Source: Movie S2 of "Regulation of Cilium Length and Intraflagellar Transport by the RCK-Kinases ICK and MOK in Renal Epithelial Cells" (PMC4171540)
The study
The authors use cultured mouse kidney collecting duct cells (IMCD-3) to ask what two kinases, ICK and MOK, do in primary cilia. They change the kinase levels, measure cilium length, and film fluorescently tagged IFT proteins in living cells.

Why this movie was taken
It is one of a set of live recordings of five tagged IFT components. It shows one cilium of a cell from a clonal line stably expressing IFT43-YFP, a tagged complex A protein; no kinase knockdown or drug is mentioned for this movie. Single greyscale panel, spinning-disc microscope, 100x objective; brighter means more IFT43-YFP. The printed clock appears to be in seconds, from 0.000 to 40.470, over 115 frames (about 0.36 s apart on average). Scale bar 1 µm. The base and tip of the cilium are not labelled in the frames.

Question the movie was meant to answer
How is IFT43-YFP distributed along the cilium, and does that distribution change over time, and if so where, in which direction and how fast?

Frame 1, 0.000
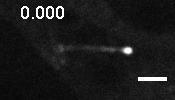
This primary cilium is a microtubule-based sensory antenna on a kidney collecting duct cell, and IFT43-YFP marks the transport machinery that maintains it. IFT43 belongs to complex A, which travels with complex B in IFT trains. In other work, kinesin-2 carries trains from the basal body to the tip, where they are remodelled, and dynein-2 returns them, with complex A especially important for return and for membrane-protein entry. The recording asks where IFT43 resides and whether it moves along the shaft, and how fast; the study relates such traffic to length control by ICK and MOK.

At the start, IFT43 is strongly polarised: most of it sits in one compact pool at one end, so bright that it looks saturated and its internal changes may be hidden. A much dimmer, uneven signal runs along the roughly 2.3 µm between the two ends, slightly stronger near the pool, and finishes in a weak spot. The unevenness may be trains, but one frame cannot show movement. Docked IFT proteins commonly concentrate at the base, yet the faint haze beside the weak end could be cell body, which would make the pool a tip accumulation. I leave base and tip open, and so cannot yet call any direction anterograde or retrograde.

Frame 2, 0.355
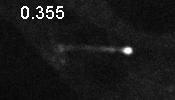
IFT43 keeps the same polarised distribution over this third of a second. The large pool stays at its end of the cilium with no measurable shift or loss, and the dim shaft signal still has its stronger stretch just short of the pool. That stretch looks slightly more defined, and the pool's shaft-facing edge a little more drawn out, but neither change is clearly larger than noise, so I do not count them as trains arriving or leaving.

The lack of visible movement does not mean transport has stopped. In other mammalian cilia, IFT trains usually move at a few tenths of a micrometre per second, so one would advance only about 0.1–0.2 µm here, less than the width of a blurred spot. The pool's stability fits a large docked or slowly exchanging store, although a bright, probably saturated pool could also lose or gain single trains unnoticed. Base and tip remain unresolved.

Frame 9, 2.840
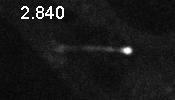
IFT43 has redistributed along the shaft while its main pool stays put, the first sign in this recording that some complex A is mobile. At the start of the interval the strongest shaft signal was a short stretch just before the pool. Through about 1.4 s it hardly moves, but by 2.1–2.8 s it is less distinct and IFT43 extends into the middle of the shaft, leaving a dimmer gap before the weak end.

Two readings fit: trains leaving the stretch near the pool and heading toward the weak end, or trains from near the weak end advancing to mid-shaft. Either would need only a few tenths of a micrometre per second or somewhat more, plausible for IFT, but I cannot follow one spot continuously, so I assign no direction or speed. The weak end also looks more diffuse, possibly from slight defocus. The pool's steadiness still suggests storage or slow turnover, though saturation could hide exchange.

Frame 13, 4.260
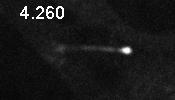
IFT43 largely holds the arrangement it had reached by 2.8 s, with no resolvable train run over these 1.4 s. The faint signal still extends from mid-shaft almost to the pool, and the dimmer gap before the weak end persists. Small changes in the shaft's texture and at the pool's shaft-facing edge are no larger than the frame-to-frame flicker, so I do not count them as trains docking or departing.

At a few tenths of a micrometre per second, a single group of trains should have moved about 0.3–0.7 µm, yet the mid-shaft boundary has not visibly advanced either way. This weakens the idea that the earlier redistribution was one group continuing steadily along the shaft. The trains may have paused, or overlapping traffic, perhaps in both directions, may be replacing signal as it leaves; blur and low contrast could hide either. The pool remains stable, and base and tip are still unresolved.

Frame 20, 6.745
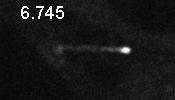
IFT43 has shifted its balance along the shaft again, now favouring the stretch beside the pool. Mid-shaft signal weakens, most clearly 0.8–0.9 µm from the pool, while the dim gap between the near-pool cluster and the pool fills from about 5.0 s and stays filled through 6.7 s. From about 6.0 s, a faint strand of IFT43 also bridges the former gap next to the weak end.

Two sources fit. Trains in the cluster and mid-shaft may be closing on the pool, since the cluster's peak ends about 0.1 µm nearer to it than at 4.3 s. Alternatively the pool may be releasing trains into the gap, since the shaft gains more beside the pool than it loses mid-shaft. Neither reading shows which end is the base, because trains approach a terminal store both when they deliver to a tip and when they return to a base.

The pool dims by about 5% and the haze by about as much, so bleaching or defocus is enough to explain it. Both ends shift together by only about 0.05 µm, which is drift or slight sway rather than transport.

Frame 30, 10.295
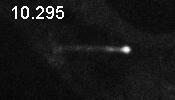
IFT43 leaves the pool's edge and gathers into a distinct cluster on the shaft, while the weak end briefly gains signal and then loses it. Through about 8.2 s the near-pool stretch is an extension of the pool, brightest right against it. From about 9.2 s that innermost signal falls and a spot stands out roughly 0.5 µm short of the pool, where it stays until 10.3 s. The peak shifts outward by about 0.25 µm in roughly 2 s, near 0.1 µm/s. That order suggests the cluster came from the pool side and then paused or queued, although it is a bulk shift and no single train can be followed.

The pool dims by about 7% here while the neighbouring haze hardly changes, so some IFT43 may have moved from pool to cluster; saturation and slight defocus keep that uncertain.

The weak end is most compact around 7.5–7.8 s, then loses about half its signal as faint beads persist along the shaft. Trains departing there would fit, as would defocus, and I cannot follow a bead outward. The recurring haze around this end suits cytoplasm near a base, but base and tip remain provisional.

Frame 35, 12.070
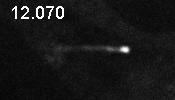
IFT43 refills mid-shaft while the cluster near the pool holds its place. At 10.3–10.7 s the middle of the cilium carries only faint beads. From about 11.0 s it becomes more continuous, and by 11.7–12.1 s a dim band of IFT43 runs from mid-shaft into the cluster. The cluster has now stayed roughly 0.5 µm from the pool for almost 3 s, long enough for a train moving at a few tenths of a micrometre per second to clear it. This strengthens the idea of paused or queued trains, or of a site that is replenished as fast as it empties.

The new mid-shaft signal could be trains arriving from the weak end or leaving the cluster. The cluster shows no obvious loss, which slightly favours arrival, but no bead can be followed, so I assign no direction or speed. The weak-end spot softens into the adjoining shaft, while its surrounding haze persists. The pool's slight shift is within drift, and its store of IFT43 appears unchanged.

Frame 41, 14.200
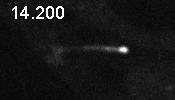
IFT43 now fills the half of the cilium nearest the pool almost continuously, while the stretch next to the weak end empties. The cluster beside the pool is still distinct until about 12.8 s, then blends into this band, as expected if its queued trains spread out or the gaps around them fill. Trains could be leaving toward mid-shaft or joining from there. The band's mid-shaft edge stays put for about 2 s, so I see no net advance and assign no speed. A fixed edge could reflect balanced traffic, or the cilium dipping out of focus beyond it.

At the weak end, IFT43 gathers from about 13.5 s into a soft patch continuous with the neighbouring haze. This resembles protein around a basal body in the cell body and further favours that end as the base, making the pool probably a tip store; without a basal marker this remains provisional. The pool shows no clear gain or loss.

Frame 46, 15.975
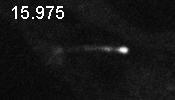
IFT43 condenses again into a cluster beside the pool as the continuous band around it thins. From about 14.9 s the stretch touching the pool dims while the site roughly 0.5 µm away strengthens, and by 16.0 s the cluster is sharper, with dimmer shaft on both sides. It sits essentially where the earlier cluster did, so the blending at 14.2 s was probably masking by neighbouring trains rather than dispersal of the cluster.

The order, inner stretch first and cluster second, suggests that some of its trains shifted outward from beside the pool. Mid-shaft trains could have joined as well, since that signal also falls, and no bead travels traceably, so I give no transport speed.

A recurring position favours a preferred pausing or turnaround site over a chance queue. In other kidney-cell cilia, many microtubule doublets lose tubules or end before the tip, so trains might stall at such a track ending; that is a guess here.

The soft patch and haze at the weak end persist, still consistent with a base. The pool shows no clear change.

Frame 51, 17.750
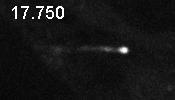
IFT43 keeps its cluster at the same site near the pool, though the cluster dims by about 15%, while dim signal beyond it extends slightly toward the weak end. The cluster lengthens toward mid-shaft at about 16.7–17.0 s, and the gap between it and the pool deepens. This further supports a persistent pausing or exchange site, with individual trains perhaps coming and going unseen.

From about 16.7 s, the mid-shaft band's far edge creeps roughly 0.1 µm toward the weak end by 17.8 s, at or below 0.1 µm/s. If the provisional base is right, trains leaving the cluster on a return run would explain this, but so would trains arriving from the weak end and filling the gap. It is a shifting edge rather than a tracked train, so it is not a transport speed.

The weak-end patch and its haze soften, through either redistribution or slight defocus. The pool shows no clear loss of IFT43.

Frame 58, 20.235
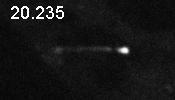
IFT43 spreads more evenly along the shaft as the cluster beside the pool loses its prominence. The cluster fades by roughly a third at its own site, still distinct at about 18.5 s and clearly dimmer by 19.2 s; at 20.2 s it remains as the near-pool end of a thin, nearly continuous band reaching the weak end. The pausing site therefore seems to hold trains for seconds and release them gradually, so it is not a fixed deposit.

A dark gap now separates this band from the pool, which brightens by about 8% even though the surrounding cell-body signal does not. Trains joining the pool would fit, but no bead crosses the gap, and sharper focus would do the same. At the far side, a dim shoulder about 1.3 µm from the pool drifts roughly 0.2 µm toward the weak end over 2.5 s, near 0.1 µm/s. It is close to noise, so I treat this as a possible direction rather than a train speed.

From about 19.2 s, IFT43 forms a more compact patch at the weak end, with haze beside it. That fits trains gathering at a provisional base, although better focus could sharpen both ends together.

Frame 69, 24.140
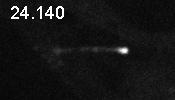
IFT43 loses its concentration at the site 0.5 µm short of the pool and becomes beaded in mid-shaft, while the gap at the pool closes. The near-pool end of the band still reaches that site through about 21.7 s, then fades. From about 22–23 s, dim IFT43 bridges to the pool, and by 24.1 s the site has no distinct cluster. The clearest bead is now about 1 µm from the pool, where it brightened in place from about 20.2 s, with a fainter one farther toward the weak end.

The bridge fills from the pool outward as the pool loses about 8% of its signal, while the surrounding cytoplasm stays level. That favours the pool releasing IFT43 into the shaft, though slight defocus could also dim a compact pool. I cannot trace the mid-shaft bead from the old cluster, so it gives no speed.

IFT43 persists at the weak end with its neighbouring haze, and a faint spot shows beyond it from about 23.4 s. This fits protein in the cell body near a provisional base, but does not identify a centriole.

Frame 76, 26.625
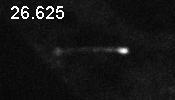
IFT43 rebuilds its concentration beside the pool while gathering into a tighter spot at the weak end. The mid-shaft beads fade toward a smoother band by about 25.6 s. The near-pool stretch strengthens from about 25 s, starting against the pool: signal about 0.3 µm away is greatest near 25 s, and by 26.6 s the peak lies about 0.45 µm away. This outward order, near 0.1 µm/s, favours trains emerging from the pool side over trains arriving from mid-shaft. It is the bulk shift of a blurred band, so I do not call it a train speed. Refilling at the same place after clearing supports a recurrent pausing or exchange site along the axoneme. A weak bead still lies about 1 µm from the pool and stays there, so it did not supply the cluster.

The weak-end spot becomes rounder and stronger through about 25.6 s without shifting, probably IFT43 docking at the provisional base, though better focus would look similar. The faint spot beyond it fades, so it is poor evidence for a stable centriolar structure. The pool shows no clear gain or loss.

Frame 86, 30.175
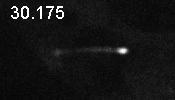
IFT43 by the pool spreads from its rebuilt cluster into a smooth band, while the weak end gives up its recent gain. The cluster settles roughly 0.5 µm short of the pool, and the stretch nearest the pool dims as it does so, which fits the last trains of that group moving out from the pool side. It stays there through about 28.4 s. Meanwhile the bead at about 1 µm creeps toward it, reaching about 0.8 µm by 29.5 s, slower than 0.1 µm/s. By 30.2 s bead and cluster form one dim band from mid-shaft almost to the pool.

The blending therefore looks like two groups converging as much as one dispersing, consistent with trains pausing briefly and with slow traffic in both directions. The bead is faint, so its shift is suggestive only and not a transport speed.

The weak-end spot softens from about 27.7 s and is dimmer by 28.4 s, with only a slight recovery at the end. Trains leaving a provisional base could explain this, but I see no pulse enter the shaft, and the neighbouring haze also fluctuates, so defocus is as likely. The pool still shows no clear loss.

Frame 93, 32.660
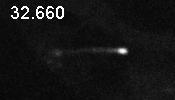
IFT43 moves in against the pool, so the band in the near half of the shaft now runs into the pool instead of stopping just short of it. Signal at the usual site, roughly 0.5 µm out, falls through the interval, while the stretch about 0.25–0.35 µm away brightens and is strongest at 31.9–32.7 s. The near-pool peak thus shifts inward by about 0.2 µm over 2–3 s, near 0.1 µm/s, the opposite of a group leaving the pool. Trains from the pausing site probably pass into the pool here, although trains emerging from it could add to the same stretch, and no single one can be followed.

The band's far edge hardly shifts, so mid-shaft trains are paused, replaced as they leave, or moving both ways. Faint beads about 0.7 and 1 µm from the pool at the end lie close to earlier positions, but are too weak to call pausing sites or give a speed.

At the weak end, IFT43 stays put with its neighbouring haze, still consistent with a base in the cell body. The pool shows no clear gain or loss.

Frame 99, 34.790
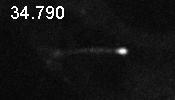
IFT43 thins beside the pool and is left mainly in mid-shaft, reversing the near-pool bias of the last interval. The stretch that ran strongly into the pool is still clear at about 33.0–33.4 s, then weakens from its outer side inward, leaving a short, drawn-out flank on the pool. That order fits trains finishing their run into the pool, whose signal stays level or rises by about 2%. By 34.4–34.8 s the faint shaft signal peaks as two beads about 0.7 and 1 µm from the pool and continues as a thin strand to the weak end. The beads brighten in place rather than arriving along a visible path, so they give no direction or speed.

The weak-end spot is compact until about 33.0 s, then slightly dimmer and more diffuse, while the adjoining strand is a little clearer. Trains leaving a provisional base could do this, as could returning trains or defocus, and both changes are near noise, so I draw no conclusion from their order.

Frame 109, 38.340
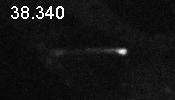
IFT43 builds up again beside the pool. The faint signal is centred in mid-shaft until about 35.5 s. The stretch within about 0.5 µm of the pool then brightens together from about 36.6 s, most strongly right against the pool, and by 38.3 s the band is strongest there and fades toward mid-shaft.

Mid-shaft signal falls over the same time but by only about half as much, and there is no visible passage from one place to the other. Trains moving up the shaft could supply part of the build-up, but the pool probably contributes too: it dims by about 8% while its shaft-facing side lengthens and the open cytoplasm holds level. The haze near the weak end also dims, so defocus remains possible. I assign no direction or speed.

At the weak end, IFT43 spreads along the cilium's axis from about 37.3 s, possibly trains gathering at the provisional base. A faint spot in the neighbouring haze is clearest around 35.9–36.6 s, then fades, so it still does not identify a centriole.

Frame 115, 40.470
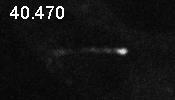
IFT43 separates from the pool's edge into a bead, ending the recording much as an earlier cluster formed. The band is strongest against the pool until about 39.05 s. Then the innermost stretch dims while a spot about 0.4–0.5 µm away holds its signal, and by 40.5 s it stands apart, with a second faint bead at about 1.0 µm. These are close to positions seen earlier, which supports recurrent pausing sites, perhaps two. The first bead's order favours an origin on the pool side; the mid-shaft bead could come from either end, and neither gives a speed.

The pool's brightest core keeps dimming, by about 6% since 38.3 s, and is no longer saturated. Release into the shaft fits, but so do bleaching and defocus. The weak-end patch becomes more diffuse beside its haze, through departure or defocus.

Over 40 s, IFT43 keeps a dominant pool, probably at the tip, that dims by roughly 30%, as the cell-body signal also does, while a small shaft fraction rearranges over seconds. Near the pool it repeatedly shifts outward and at least once inward, at about 0.1 µm/s. Confirming true train speeds would need unsaturated, brighter imaging and a basal marker.

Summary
IFT43 is part of complex A, which in other cilia travels in motor-driven trains that carry cargo along the axoneme. In this renal cilium, one compact pool dominates throughout, while a small fraction rearranges along about 2.3 µm of shaft. IFT43 starts concentrated just short of the pool, extends into mid-shaft by 2.1–2.8 s, and fills the gap beside the pool by 6.7 s. It then draws out from the pool's edge and stands as a cluster about 0.5 µm away from about 9 s, partly masked near 14 s, fading from 18.5 s and gone by 24.1 s. A second cluster rebuilds from the pool side at 25–28 s, meets a mid-shaft bead, and shifts inward against the pool by 32–33 s. Signal is left in mid-shaft at 34.8 s, rebuilds by the pool at 38.3 s, and separates into beads at 40.5 s. The pool dims by roughly 30% overall, much as the haze and cell body do, so bleaching is the main explanation. Shorter changes of 7–8% (loss at 6.7–10.3 s, gain at 17.8–20.2 s, loss at 20.2–24.1 and 34.8–38.3 s) may include exchange with the shaft, or focus.

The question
Partly answered. Distribution is clear: IFT43 concentrates at one end, with weak, uneven shaft signal and a faint opposite end (0.000, 6.745, 17.750, 30.175, 40.470). It changes within seconds, chiefly in the 0.6 µm beside the pool. There the peak shifts away from the pool at about 8–10, 14.5–16.5 and 24.5–28 s, and toward it at about 29–33 s, at roughly 0.1 µm/s. These are bulk shifts of blurred signal and no single train is resolved, so transport speed is not answered. They are slower than the means reported for IFT88 in the same cell type (0.38 and 0.56 µm/s), but within the spread in olfactory cilia, where particles, including complex A, ranged from nearly stationary to almost 0.6 µm/s [PMC4284812]. A bright train crossing the shaft at a few tenths of a micrometre per second should have shown; dim ones would be missed. Base and tip are unmarked. The companion recordings appear to be displayed in one orientation: the bright ends of KIF17 and of ICK, a kinase found mainly at ciliary tips [PMC8423421], correspond to this pool, and the brighter ends of IFT20 and BBS8 to the weak end. The pool is therefore probably the tip, which would make the outward shifts retrograde. Against this, endogenous IFT140, another complex A protein, sits mainly at the base in human RPE1 cells [PMC6848114].

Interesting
First, IFT43 repeatedly gathers about 0.5 µm from the pool, and sometimes near 1 µm. This could mark pausing sites or changes in axonemal structure. Confidence is low to moderate, because crossing trains or noise could mimic fixed sites. Two-colour imaging with complex B and correlative electron tomography would test it.

Second, clusters seem to form by moving out from the pool, as expected if complex A is stored at a tip and released in batches for return. In Chlamydomonas, arriving trains split, mix and reassemble into return trains at the tip [PMC5662288]. Confidence is moderate for the outward order and low for its meaning, since saturation hides the pool's own changes. Unsaturated imaging, FRAP of the pool and a basal marker would measure turnover and identify the end. Comparison with endogenously tagged IFT43 would check for overexpression.

Third, the release looks episodic, several seconds apart. Loss of ICK function makes complexes A and B accumulate at ciliary tips in other work [PMC8423421], so longer recordings with an axonemal reference, with and without ICK or MOK knockdown, could test whether these kinases set its timing. Confidence is low, since focus changes contribute.

